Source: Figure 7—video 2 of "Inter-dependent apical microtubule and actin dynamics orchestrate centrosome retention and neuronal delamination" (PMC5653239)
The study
The authors use live imaging of chick embryo spinal cord slices, with drugs and genetic tools, to study actin, microtubules and the centrosome in cells of the neuroepithelium becoming neurons, including whether and how these cells leave the apical (ventricular) surface.

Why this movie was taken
It is the control for knockdown of Drebrin, a protein that binds actin and interacts with a microtubule-end protein. Neural tubes were electroporated in ovo with a scrambled shRNA construct (Drebrin-shScrambled; green, labels the cytoplasm) plus pCIG-Neurog2 (green, labels the nucleus), which drives neuronal differentiation. Both markers share one green channel. Single panel; deconvolved widefield maximum intensity projections of a transverse slice, about 33 planes 1.5 µm apart, one image every 10 min. The printed clock runs from 110 to 900 min. No scale bar is visible in the frames supplied, and the apical side is not marked in them.

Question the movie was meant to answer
How do the shape, position and apical attachment of a cell expressing the scrambled control behave over these hours?

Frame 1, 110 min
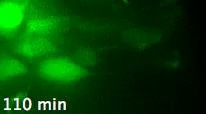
The cells here belong to the embryonic chick neuroepithelium, where each progenitor spans the wall from the ventricular (apical) to the outer (basal) surface. In this tissue a newborn neuron moves its cell body basally while a thin apical process still anchors it to its neighbours through cadherin junctions backed by an actin cable. Earlier work shows that it then constricts this process by actomyosin, sheds the tip and withdraws. Neurog2 pushes the electroporated cells into that programme. The scrambled shRNA should leave Drebrin intact, so these cells show what happens when actin and microtubules can still be coordinated through it.

Several expressing cells already have their bodies grouped together, away from the unlabelled margin, as expected of differentiating neurons if that margin is the ventricle, which is my guess from the layout. The clearest candidate is a bright, spindle-shaped cell that tapers toward the margin into a faint, thin process, soon lost from view. Its tip cannot be traced, so attachment is unproven; a small bright spot near the margin could be an endfoot, but nothing visibly links it to this cell. Cytoplasmic and nuclear reporters share one channel, so the bright ovals are cell bodies whose nuclei cannot be separated out.

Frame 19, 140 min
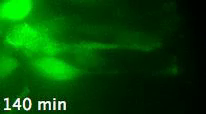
The spindle-shaped cell is probably still held at the margin while its body moves away. Over these 30 min its body and tapered end shift a short way from the margin, while the bright spot stays at the margin. The cell's thin process and the spot now lie almost in line, with faint signal between them, so the spot is more plausibly this cell's endfoot than it seemed before. A gap remains, so continuity is unproven. A fixed tip and a retreating body would mean the process is lengthening rather than withdrawing, and no shedding is visible.

Above it, a neighbouring cell body appears to join a long process that runs toward the margin and fades short of it. It brightens within one 10-min step, but dim segments already lay along this path, so a pre-existing process has probably filled with cytoplasm or come into better view rather than grown. The bodies beside it have shifted and now overlap in projection, so which one owns the process is uncertain.

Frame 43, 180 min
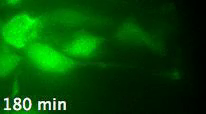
The spindle-shaped cell probably remains tethered at the margin as its body edges farther away. Its process now slants from the tapered end toward the endfoot-like spot, and the two stay aligned as both shift, so attachment is more likely despite a persisting gap. Lengthening is slight and partly confounded, because neighbouring bodies shift too. No constriction or shedding is visible.

A second cell body appears within 10 min along the path of the long process, then stays nearly in place, at times linked toward a fainter triangular cell nearer the margin. The earlier note probably assigned that process to the wrong cell: this body or the triangular one is a better owner. The second body could have moved apically along the process, as progenitor nuclei do before dividing, but dim signal was already there, so it may have come into view.

The bright neighbour becomes lobed, notched, then rounder and compact, suggesting cortical remodelling or stress; division or death is unproven.

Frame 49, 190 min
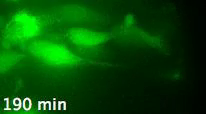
The spindle-shaped cell probably stays tethered, but its body pauses or slips slightly back: its apical-facing end moves toward the margin and sharpens into a clearer proximal process. The endfoot-like spot dims but hardly moves, so this step does not continue the slight lengthening noted earlier. Several bodies shift together, so some of the movement may be tissue displacement. The middle of the process remains untraceable, and the spot's dimming alone is not evidence of shedding.

The second cell elongates and tapers toward the margin, its tip now meeting the fainter triangular signal. This strengthens the case that it owns the long process, with part of the "triangular cell" perhaps being that process, though projection overlap could mimic continuity. A small rounded knob appears there within one 10-min step, possibly a bleb or a structure entering view.

The compact bright neighbour becomes a smaller, intense mass beside dimmer, uneven material. Fragmentation of a stressed or dying cell is possible, but overlapping cells could look similar; no division is evident.

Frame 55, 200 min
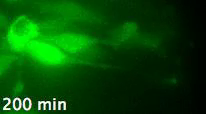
The spindle-shaped cell resumes drawing its body away from the margin, probably while still attached. Its apical-facing end retracts and becomes blunter, while the basal end hardly moves, so cytoplasm, and perhaps the nucleus, has probably been pulled basally, leaving more thin process behind. The endfoot-like spot shifts only slightly and brightens, with a short tail pointing toward the cell. This argues against the earlier dimming being loss of the tip, although the middle of the process is still invisible.

The second cell moves basally as a whole and dims. A thin strand now runs from it to the triangular signal, which stays nearly in place, supporting a shared process. The knob broadens and fades, so a bleb is only one possibility.

The bright neighbour now forms a ring around a dark core, making the earlier fragmentation reading less secure. A vacuole or an unlabelled cell it encircles could explain this; a Neurog2-reporter-positive nucleus should not look dark.

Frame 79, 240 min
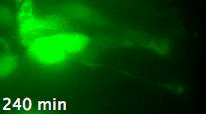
The spindle-shaped cell keeps its apical attachment: its thin process can now be followed, with only faint breaks, from the body to the endfoot, which largely closes the gap left in earlier notes. The endfoot is still at the presumed ventricular margin, and body and endfoot shift together, so the process barely lengthens and basal movement has probably paused. The body itself becomes broader and rounder, perhaps as cytoplasm and nucleus settle into it. I see no shedding; the patchiness is probably weak signal in a very thin process.

The second cell's process now reads as a broader band ending in a widened foot near the margin, so the "triangular cell" was probably mostly this process. Its side knob narrows and is largely gone by 220 min. Its body brightens and merges with the spindle-shaped cell in projection, which need not mean fusion.

The ring-shaped cell dims, then reappears with a taper toward the margin, and finally elongates, making death less likely, although overlapping cells could contribute.

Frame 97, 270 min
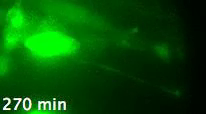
The spindle-shaped cell probably remains tethered apically: its process stays traceable as a thin, nearly straight strand, faintest next to the body, and its endfoot still lies near the margin. The endfoot shifts slightly basally, but the body shifts farther, so the process lengthens modestly. Neighbouring bodies shift the same way, especially after 260 min, so tissue displacement could explain much of this. The merged bodies lose their notch and become one compact spindle, probably through superposition rather than fusion, leaving it unclear which body owns which process.

The second process is changing more: its link to the body dims and its foot condenses into an isolated blob without leaving its position. Thinning or constriction could precede release, but the process could equally have become too faint to see; shedding is not shown. A small spot beside its path appears by 270 min, of unknown origin.

The formerly ring-shaped neighbour's region loses its arm toward the margin and rounds up by 260 min, suggesting withdrawal of a protrusion, although its cells overlap.

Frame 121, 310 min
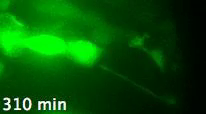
The two overlapping cells separate, and one moves its body back toward the presumed ventricle. A dim lobe extends apically from the merged spindle by 290 min, then fills and rounds up by 310 min, leaving a narrow neck to the other body. Because the two bodies merged in earlier frames, separation is more likely than division. The margin and endfoot shift slightly basally, so tissue drift cannot explain the advance.

The thin process now emerges beside the advanced body and still reaches its endfoot. It already ran beneath the merged bodies before this cell advanced, so it may simply pass under it, and its owner stays open. The advancing nucleus has probably moved apically, as in interkinetic migration or a stall in basal translocation. The endfoot dims and broadens without visible release.

The second process is traceable again at 280–290 min, running from the end of the merged bodies to its foot, weakening the earlier suggestion of release. The small spot then swells into an irregular, branched mass strung to the foot, perhaps a cytoplasmic swelling with protrusions. Its link to a cell body is no longer visible, so severing remains possible but unproven.

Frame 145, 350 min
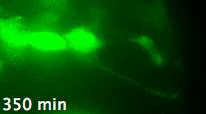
The advanced cell stops moving toward the presumed ventricle, and the second process now looks like its own. Its body shifts sideways by 320 min, exposing a dimmer lobe from which the thin process continues to the endfoot. By 330 min the bright body has its own apical taper, with a faint strand running toward the second process. The thin process may therefore belong to a dimmer cell behind it or to the more basal cell, although one cell with two branches, or overlap in projection, remains possible.

The strand, still just detectable at 350 min, makes severing of the second process less likely. Its ragged swelling smooths into a bent band joined to the foot by 330 min, probably as protrusions retract and cytoplasm redistributes, then becomes beaded while the foot stays in place.

The thin process fades near the cell bodies, but its endfoot persists near the margin, so release is not shown. The two bright bodies overlap again at 340 min and separate by 350 min, arguing against division.

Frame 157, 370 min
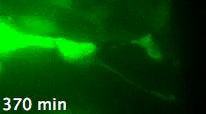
The more basal of the two cells has probably moved its body sharply away from the presumed ventricle. It abuts the other body at 350 min and merges with it in outline at 360 min. By 370 min its bulk lies farther basally, leaving a narrow, tapering band that still reaches the neighbour. The endfoot shifts much less, so drift is a poor explanation. Cytoplasm, and probably the nucleus, has been pulled basally along a trailing process, although another bright cell already lay there and may contribute to the mass.

The apical body changes from round to blocky to wedge-shaped without clear advance. A dim lobe at its side fills by 370 min, through redistributed cytoplasm or an overlapping cell. The cleft between the bodies favours separate cells.

Both processes persist. The strand to the second process shows clearer, broken segments, further weakening severing, while its beaded swelling becomes triangular with a rounded foot. The thin process still reaches its endfoot; I see no release.

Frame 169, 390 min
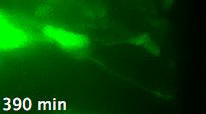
The apical body is being drawn basally while its processes stay in place, so it probably remains tethered. It changes from a wedge to a slanting spindle by 390 min, and its apical-facing end retreats farther than the endfoot or the swelling on the second process, which move only slightly. Both processes therefore lengthen modestly, beyond what drift would explain. Cytoplasm, and perhaps the nucleus, has probably been pulled basally.

The basal cell loses its band to this neighbour: the band shortens and narrows by 380 min, then only dim signal remains beside a blunt, rounded body. Withdrawal or thinning of its trailing process fits, but a focus change could contribute, and the basal cell's own apical attachment is unknown.

The strand to the second process is now nearly continuous, making severing unlikely. The foot's abrupt edge at 390 min looks like a processing boundary, so it is not evidence of shedding. The thin process still emerges from the dim lobe beneath the bright body, supporting a separate owner, and reaches its endfoot.

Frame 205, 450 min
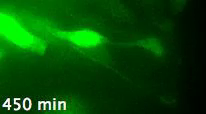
The apical cell reverses again: its body slides toward the presumed ventricle, mostly by 410 min and again by 450 min, while its swelling near the margin shifts much less. The strand between them therefore shortens, and by 410 min it runs unbroken from the body's pointed tip, so this cell very probably owns the second process and was never severed from it. By 450 min the bulk has rounded up apically, leaving a thin basal tail. A nucleus pushed or pulled along an intact process would give this shape, suggesting back-and-forth translocation rather than steady basal exit.

The thin process can now be followed past the dim lobe and beneath the bright body, further supporting a separate owner. It is traceable nearly to its endfoot at 440 min; by 450 min its distal part has faded and the endfoot is a faint arc. Thinning before release is possible, but one dim frame does not show it.

The basal cell briefly approaches its neighbour at 400 min, retreats, then extends a blunt lobe that fills by 450 min.

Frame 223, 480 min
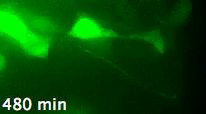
The apical cell rounds up in place and remains tethered through the second process, with little net translocation. Its thick basal tail is lost by 460 min while the bulk hardly moves along its axis, so the tail has probably emptied into the body or thinned below detection; a faint trace toward the basal cell hints that some of it persists. By 470 min the body is domed, with cytoplasm spreading into a cone at its apical end. The strand from this cone still reaches the swelling, which becomes triangular by 480 min. Sideways movement is partly shared with both processes, suggesting tissue drift.

The thin process is traceable almost to its endfoot again at 460–470 min, weakening the suggestion at 450 min that it was thinning before release. At 480 min it is beaded with a distal gap, but the endfoot persists as a slender streak aligned with it, so shedding is not shown.

The basal cell's apical lobe fills further, but its straight edge is probably a processing boundary, hiding the true tip.

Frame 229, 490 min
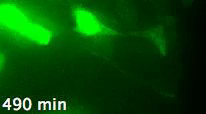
The apical cell swings sideways on its tether: its body shifts and tilts in one 10-min step, while the tip of its apical cone and the swelling near the margin hardly move. The second process is therefore probably still anchored and acting as a pivot. The basal cell shifts sideways in the same direction, so slow tissue deformation around the cell bodies is likelier than translocation by either cell. The body also changes from a dome to an oblique spindle, with a small corner left where its basal tail emerged, so some of that tail may persist.

The strand and swelling dim, and the swelling draws out into a slender foot, perhaps as cytoplasm drains or the process leaves focus. The strand remains traceable, so release is not shown. The thin process is fainter but holds its course to an endfoot that stays in place.

The basal cell now shows a narrower, blunt apical tip instead of the straight edge, which supports that edge being a processing boundary. No apical process is visible from it.

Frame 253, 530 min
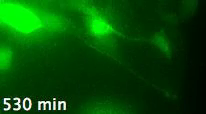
The basal cell is pulling in its apical lobe. As its bulk withdraws between 490 and 510 min, the lobe thins to a stalk with a knobbed tip that stays almost in place, as if briefly held there. The stalk persists at 520 min but is gone at 530 min, leaving a blunt point on the body. No fragment remains, so rapid retraction is likelier than shedding, although the tip could have left focus. It never visibly reached the margin, so this is not evidence of apical abscission.

The apical cell remains tethered. Its cone drains into a thin, continuous strand by 510 min, then its body advances modestly toward the margin, beyond the slight shift of the swelling. The body also shrinks and dims while faint signal appears basally, perhaps cytoplasm entering a basal process or an overlapping cell.

The thin process becomes straighter and traceable almost to its endfoot, arguing against release. It seems to extend basally past the bright body, again favouring a separate owner.

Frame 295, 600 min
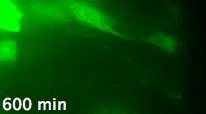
The apical cell shifts its bulk basally and elongates while still tethered by the second process. Its compact body fills out on the basal side from 550 min and becomes a long, dimmer spindle by 600 min. Its apical-facing taper hardly retreats, so cytoplasm, and perhaps the nucleus, has probably moved basally inside an attached cell. The slender foot rounds into a compact knob by 560 min, then elongates and reaches slightly nearer the margin. The strand is continuous at 570 min and only faint just before the knob by 600 min, so constriction is possible but severing is not shown.

The spindle pulls clear of the thin process, whose course continues basally past it, now strongly supporting a separate owner. The dim lobe disappears while that process persists, so earlier notes probably erred in treating the lobe as its cell body. Its distal half breaks into faint dots at 590–600 min while the endfoot remains: possible thinning, but poor signal fits too.

The basal cell withdraws farther basally, mostly after 570 min.

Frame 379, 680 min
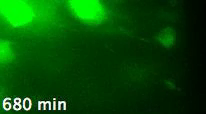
The apical cell draws its body basally until about 650 min while its foot stays near the presumed ventricle, and the second process thins sharply. By 620 min its apical taper has retreated and the body has shifted, and by 630 min the foot has rounded into a compact knob as the strand almost disappears. Cytoplasm draining out of a stretched process, or constriction of it, fits this order. Severing is again unlikely: a thin, beaded strand leads to the knob at 680 min, though its last stretch to the body is faint. Between 650 and 680 min the body becomes rounder and much brighter and regains most of the lost ground toward the margin, so the basal pull was not lasting. Its upper part lies outside the field, and an overlapping cell could contribute.

The other thin process breaks into faint fragments, but its endfoot changes: from 650 min it brightens into a slender streak, with a small separate spot at its apical end joined by a dim neck. This is the shape expected when a process constricts just below its tip before shedding it, though the neck is not yet broken.

The basal cell retreats until 640 min, then advances again by 660 min.

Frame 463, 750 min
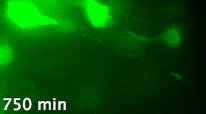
The thin process looks increasingly pinched near its tip, while the apical cell stays tethered and advances again. The thin process's endfoot brightens into a bulb, and the small spot on its apical side stays at the margin. At 690 min the neck between them falls almost to background, then faint signal returns. By 750 min the spot has dimmed and lies slightly farther from the bulb, so cytoplasm is probably being squeezed or drawn basally out of the tip. From 720 min the process itself reappears as a straight strand, traceable by 750 min almost to the bulb. The basal cell shifts apically and extends a pointed taper that, with dim signal beyond it, leads toward the strand's basal end. It could own the thin process, though the dim signal may be another cell lying along the same line.

At 700 min the apical cell's process runs almost unbroken from body to knob-shaped foot. The body then shifts apically in one 10-min step while the foot barely moves, and the distal process becomes bent, with a thicker segment joined to the foot by a narrow neck. Probably the shortened process slackens and cytoplasm collects in it. The neck persists at 750 min without pinching off, although the link to the body is faint.

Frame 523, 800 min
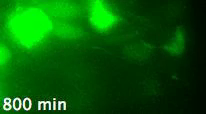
The thin process begins to let go. Its bright bulb holds near the margin until 790 min, with the faint distal spot still beyond it. In the last step the bulb shrinks to a dot and shifts basally farther than the neighbouring foot, while a very faint spot remains at the margin, so the gap between them widens. Constriction followed by shedding of a small apical tip is therefore the likeliest reading, although the spot is close to the limit of detection and simple thinning of the neck would look similar.

The basal cell is a strong candidate for its owner: by 770 min its taper has narrowed into a fine process that runs into the strand and on, faintly, toward the bulb. The link does not hold in view. The taper shortens at 780–790 min, leaving a short mid-strand segment, and by 800 min the body has rounded into a diamond pointing sideways. A dim, spindle-shaped cell lies along the same line, so ownership is not settled.

The apical cell probably remains tethered. Its body regains a point toward the margin by 790 min, while the neck before its foot thins but is still faintly traceable at 800 min. The foot flattens along the margin, suggesting continued adhesion. A dim oval beside this process becomes clearer, probably another cell out of focus.

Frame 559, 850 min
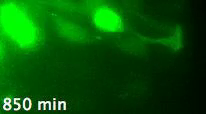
The thin process has let go of the presumed ventricle and is withdrawing. Its tip, already leaving the margin at 800 min, moves basally about one and a half lengths of the apical cell's body by 820 min, then roughly half as fast, and by 830 min is a bright bulb on a continuous strand. By 850 min it lies basal to the apical cell's process. The neighbouring foot barely moves, so drift cannot explain this. Released tension and active contraction probably both contribute. The faint spot left at the margin at 800 min can no longer be found, so a shed tip may have dispersed or faded. With the earlier narrowing, abscission is more likely than loss of adhesion alone, but not proven.

The owner stays uncertain: the strand runs back along the dim spindle-shaped cell, which tapers along it, and may pass beneath it toward the basal cell. The basal cell elongates obliquely and shifts basally, mostly by 820 min.

The apical cell remains tethered. Its process is traceable almost to its body by 830 min, and by 850 min its neck has thickened into a broad foot spread along the margin, arguing against imminent severing.

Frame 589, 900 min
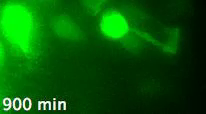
The apical cell ends the movie still tethered to the presumed ventricle. Its body rounds up and advances modestly, mostly after 880 min, while its foot stays spread along the margin. A thickened segment beside the foot at 860 min disappears, and by 900 min the process is one straight band joined directly to the body. Cytoplasm redistributing along the process, perhaps with renewed tension, could explain this. Continuity now argues strongly against recent severing, although the foot has become a dim, angled outline with the process entering at one end.

The released process keeps withdrawing: its tip lies farther basally by 860 min, close to the dim spindle-shaped cell, then fades and is lost by about 880 min. This favours that cell as owner, but the tip could have passed behind it. The cell also retreats slightly and loses some of its taper.

The basal cell widens, then narrows to a sideways-facing point, with no visible apical process. These controls therefore show one withdrawal and one persistent attachment.

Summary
Newborn neurons move their cell bodies basally while a thin apical process still holds them at the ventricle; in earlier work, actomyosin then constricts this process and sheds its tip. Here Neurog2 drives that programme with Drebrin presumably intact. Two processes could be followed to the presumed ventricular margin. A very thin one was traceable from about 210 min and kept its endfoot there, through spells of fading, until about 790 min. From 650 min that endfoot became a brightening bulb with a small, dimming spot beyond a narrow neck. The bulb then left the margin and retreated basally until lost by about 880 min. A thicker process very probably belongs to the apical cell. That cell's body advanced by 310 min, drew back by 390, advanced by 450, drew back between about 550 and 650 and had advanced again by 710, while its foot stayed near the margin. The process swelled, thinned and straightened, probably as cytoplasm and tension redistributed, and at 900 min still joined body to foot.

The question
The movie answers this partly. One control cell stays attached throughout: its body changes between spindle and round and moves both ways, while its process reaches the margin (390, 600, 900 min). Another process keeps its endfoot for hours, narrows near its tip (650–790 min), then detaches and withdraws (800–850 min), whereas the neighbouring foot barely moves, so drift is a poor explanation. Controls can therefore withdraw, but not all do so in this window. Abscission is the likeliest route: a narrow neck precedes separation, and a faint spot stays at the margin as the bulb leaves at 800 min. It is not proven, because that spot is near the detection limit and is lost by 810 min. The withdrawing cell is either the basal cell or the dim spindle-shaped one, the apical side is inferred, and two processes cannot give a rate or show Drebrin's role.

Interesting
1. The apical cell's body reverses repeatedly while tethered. This could be interkinetic-like nuclear movement or a contest between apical and basal pulling. The body movement is fairly certain, though its upper part leaves the field from about 610 min; its cause is not. A separate nuclear marker, a cell-cycle reporter and dynein or myosin inhibition would test it.

2. The thin process looks pinched near its tip for about two hours before it lets go, and the bulb below the neck brightens roughly twofold while the spot beyond it dims. Cytoplasm may be squeezed basally as the neck constricts. I am fairly sure of the shape change, less sure that the spot is the shed tip. F-actin, ZO-1 or centrosome markers could settle it. The apical cell's foot does the opposite, spreading from a knob (680 min) to a broad, angled outline (850–900 min), perhaps by reinforcing adhesion.

3. The thin process retreats fastest until 820 min, then at roughly half that rate, with a bulb at its tip. This may reflect released tension followed by active contraction. I am moderately sure of the slowing, less sure of the cause. Laser-cutting attached processes, with and without blebbistatin, would compare passive recoil.

